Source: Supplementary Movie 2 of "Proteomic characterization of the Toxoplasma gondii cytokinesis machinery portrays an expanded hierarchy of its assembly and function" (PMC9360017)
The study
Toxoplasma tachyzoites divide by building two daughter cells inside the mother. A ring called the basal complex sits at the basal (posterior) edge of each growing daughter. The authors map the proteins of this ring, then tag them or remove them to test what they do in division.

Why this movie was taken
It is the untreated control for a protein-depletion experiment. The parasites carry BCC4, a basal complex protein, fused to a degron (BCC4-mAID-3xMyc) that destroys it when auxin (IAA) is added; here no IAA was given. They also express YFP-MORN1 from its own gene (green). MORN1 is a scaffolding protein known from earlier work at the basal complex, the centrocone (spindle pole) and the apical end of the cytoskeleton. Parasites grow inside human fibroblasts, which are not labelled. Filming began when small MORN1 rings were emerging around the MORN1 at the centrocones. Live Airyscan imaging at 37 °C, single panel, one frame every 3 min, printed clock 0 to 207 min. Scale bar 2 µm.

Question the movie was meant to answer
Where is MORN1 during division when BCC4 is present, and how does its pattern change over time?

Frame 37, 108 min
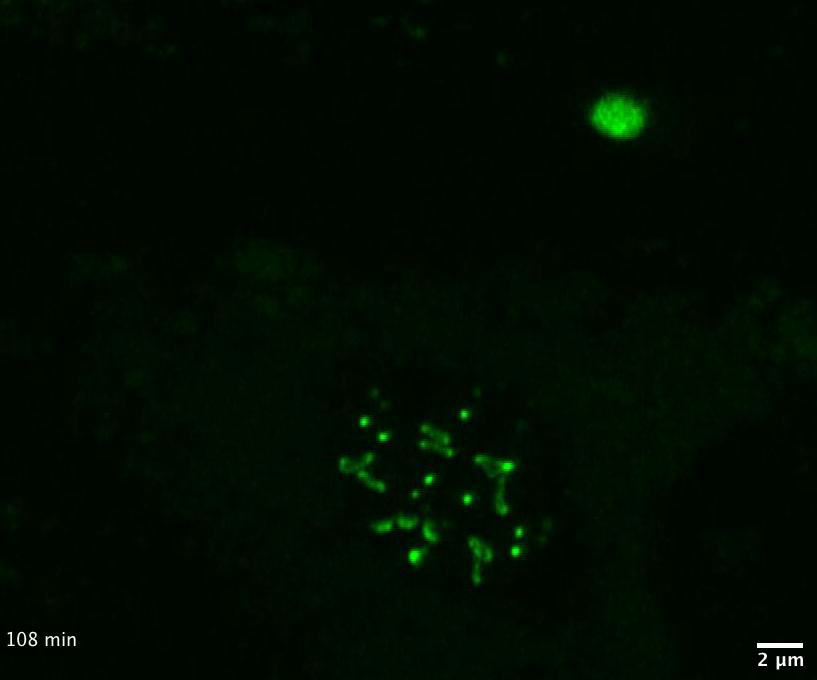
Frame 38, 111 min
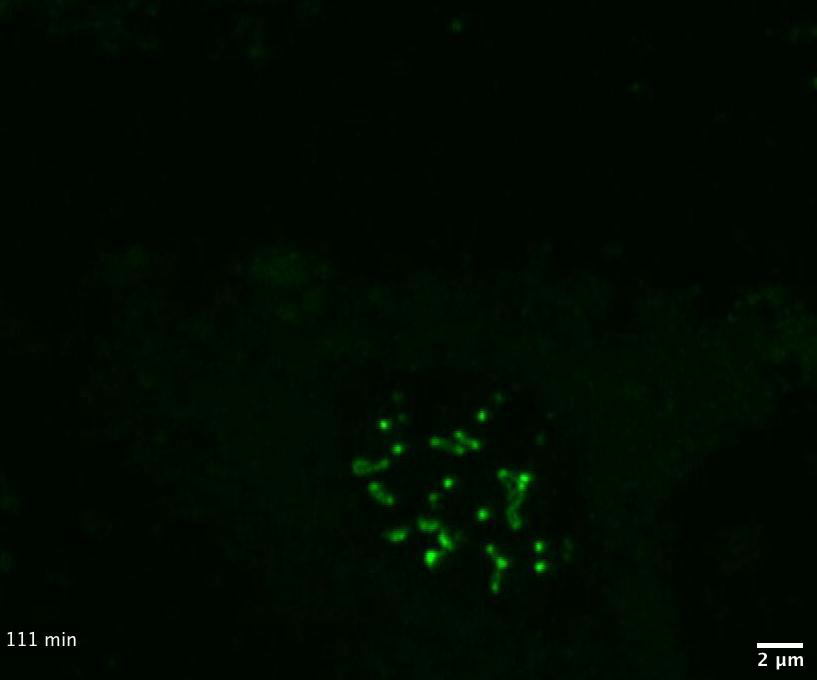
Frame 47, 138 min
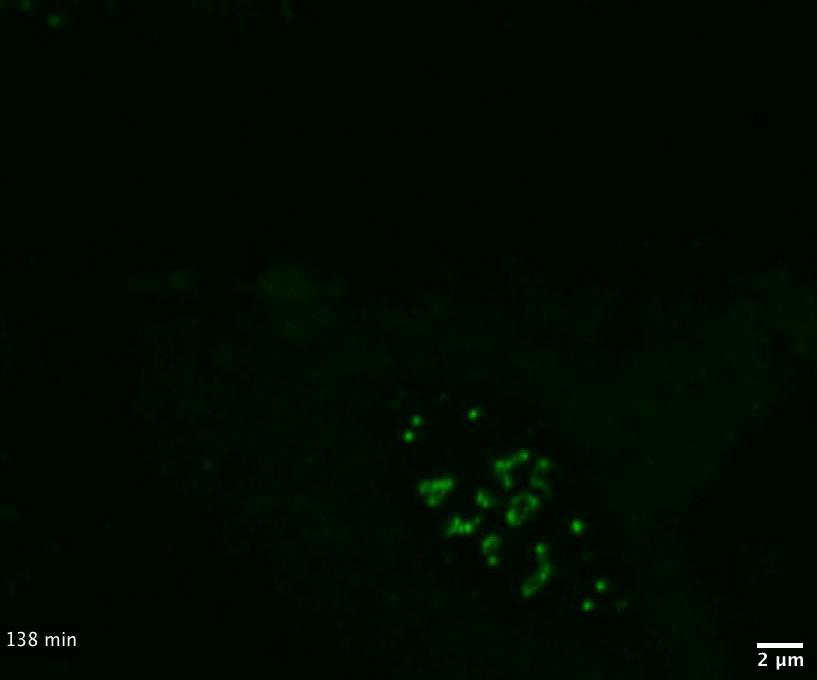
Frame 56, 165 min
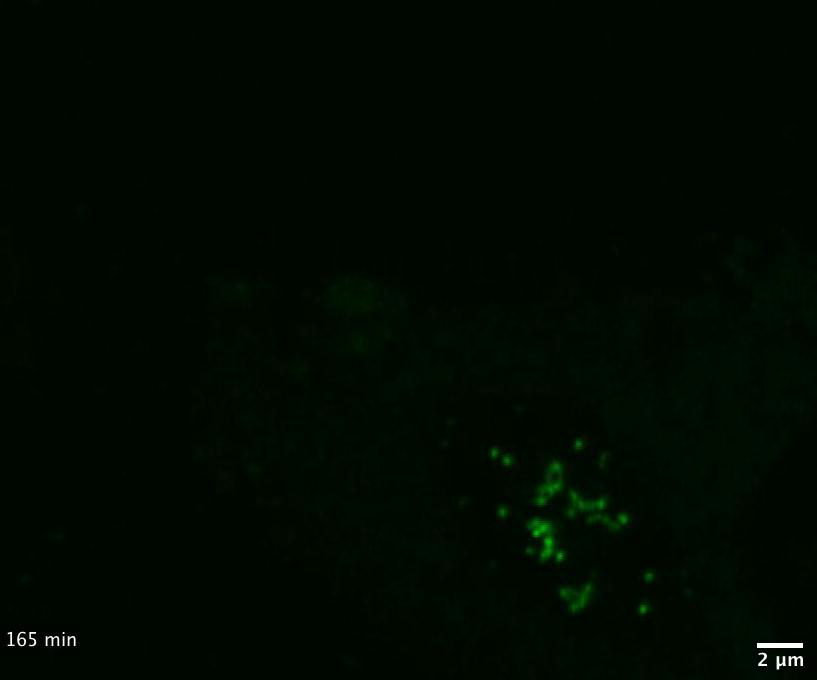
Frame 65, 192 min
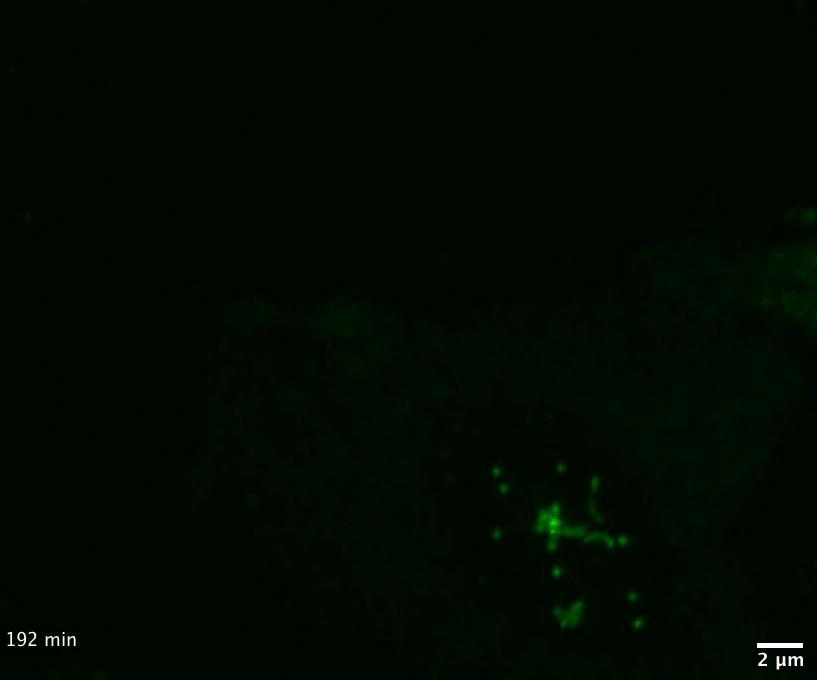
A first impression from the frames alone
Reversed daughters seem to push past the mothers' posterior hub and come out on the far side, giving a radial array of eight. Seen: at 117-135 min the inner centrocones move in among the mothers' basal complexes. By 147-153 min a focus stands clear on the cluster's left edge, with a faint spot beyond it at 153-165 min, the order expected for a bud led by its apical end. By 171-192 min eight centrocone-like foci surround a central MORN1 mass. Inference: the inner buds elongated past the hub and so joined a rosette with bases inward. This would be a mechanical way to tolerate wrongly pointed daughters. Identity is not tracked with certainty through the crowd, and rolling of the vacuole could mimic it.

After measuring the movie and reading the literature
Two inward-pointing daughters; passage past hub unproven
In one four-parasite vacuole, two of eight daughter parasites began pointing at the mothers' shared rear hub; one of them probably shifted by about two micrometres to the hub's left edge, but neither was shown to push through to the opposite side.

Toxoplasma mothers build two daughters, normally pointing the same way as they do. Here four mothers share a rear hub of MORN1 complexes, and the first reader proposed that two reversed daughters push past it.

The decisive tests do not establish that. Identity cannot be followed through the crowd at 132-141 min. Neither of the two inner buds (0 of 2) is shown to reach the side opposite its start: seen from the hub the foci swing round by roughly 50-120 degrees. And only 1 of 2 shows motion of its own. Against the six outer centrocones, the lower focus is within 0.5 µm of where the upper-right mother's inner centrocone already was at 126 min, below the error of the fit. The left focus is 2.2-2.6 µm from the upper-middle mother's inner centrocone, above error, also when a tilt of a flat array is allowed.

The beginning is sound. Two of eight buds have a faint leading spot toward the hub, marked as apical ends by the authors. A brighter dot nearby is present at time zero and is not a daughter's tip. A fixed parasite of the same line also has one daughter pointing rearward.

The end is partly sound. Six of eight centrocones stay at the rim and two similarly bright foci later stand left of and below the cluster. By elimination they are the inner two, an inference weakened by two extra MORN1 spots, one as bright as the lower focus. Whether the final array is radial depends on its centre: the largest empty sector falls from 240 degrees to 103 about the whole central mass, but only to 130-184 about its mothers-like part.

The cluster also moves inward, by 0.6-1.2 µm judged by that part or about 1.5 µm judged by a bright nub; the larger centroid value of 2.3 µm includes the daughters' own basal complexes. My reading is that inner buds swing beside the hub while it draws in (about 50%). Out-of-plane rolling remains the main rival (about 30%). A faint spot that seemed to lead the left focus later drifts away. Cause and depth are untested.

This is one vacuole; the only other live movie is a depleted one without this stage. The paper shows the movie to 90 min and does not discuss inward buds. Oppositely directed daughters are known, about 5% in wild-type-complemented parasites. What remains new is a live, incompletely tracked record of where two of them go.

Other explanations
(1) Rolling or focus change only exchanges projected positions, 30%. For: no z information; scale falls to 0.86; foci at different depths shift differently on tilting. Against: rotation under 3 deg, and an affine fit (tilt of a flat array) still leaves B2 2.1-2.7 µm off. Tilt of a thick array is not excluded.
(2) The left or lower focus is mother material (dot or nub), 15-20%. For: both extra spots enter the crowd; the lower focus's brightness 1.0-1.5 overlaps the nub's 1.1-1.6. Against: the left focus fits centrocones (0.77-1.02), and centrocones would be missing from eight.
(3) Literal pushing of both buds through to the opposite side, about 10%. Against: 0 of 2 reach the opposite angle; 1 of 2 shows no own motion.
(4) Registration or splice artefact, under 3%: smooth frame differences; gradual bleaching.

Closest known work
Nearest: PMC6785269 (opened). In fixed IMC3-stained vacuoles 94.6% of daughters grew in the same orientation in wild-type-complemented parasites, 42.9% without CAP, where rosettes and the central residual body are lost. Same: oppositely directed sisters occur at a few percent normally. Left as new: a live record, in one vacuole, of where two such buds go.
PMC5375643 (opened): residual body organises the rosette; F-actin retreats to it in replication. No inverted daughters in the passages read.
PMC4134349 (opened): emergence timing and mother IMC recycling; no daughter direction in the passages read.
PMC2924399 (abstract only): MORN1 loss gives double-headed parasites, a different defect.

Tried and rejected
Blob linking through frames 45-48: foci merge. Faint spots as proof of final bud direction: one drifts off after frame 57. The dot above the cluster as B2's tip: present at frame 1. In-plane rotation: under 3 deg. My earlier claim that the hub moved about 2.3 µm and that the array is plainly radial: both depend on counting daughters' basal complexes as hub, so narrowed. Movie 3 as a repeat: different condition, no comparable stage.

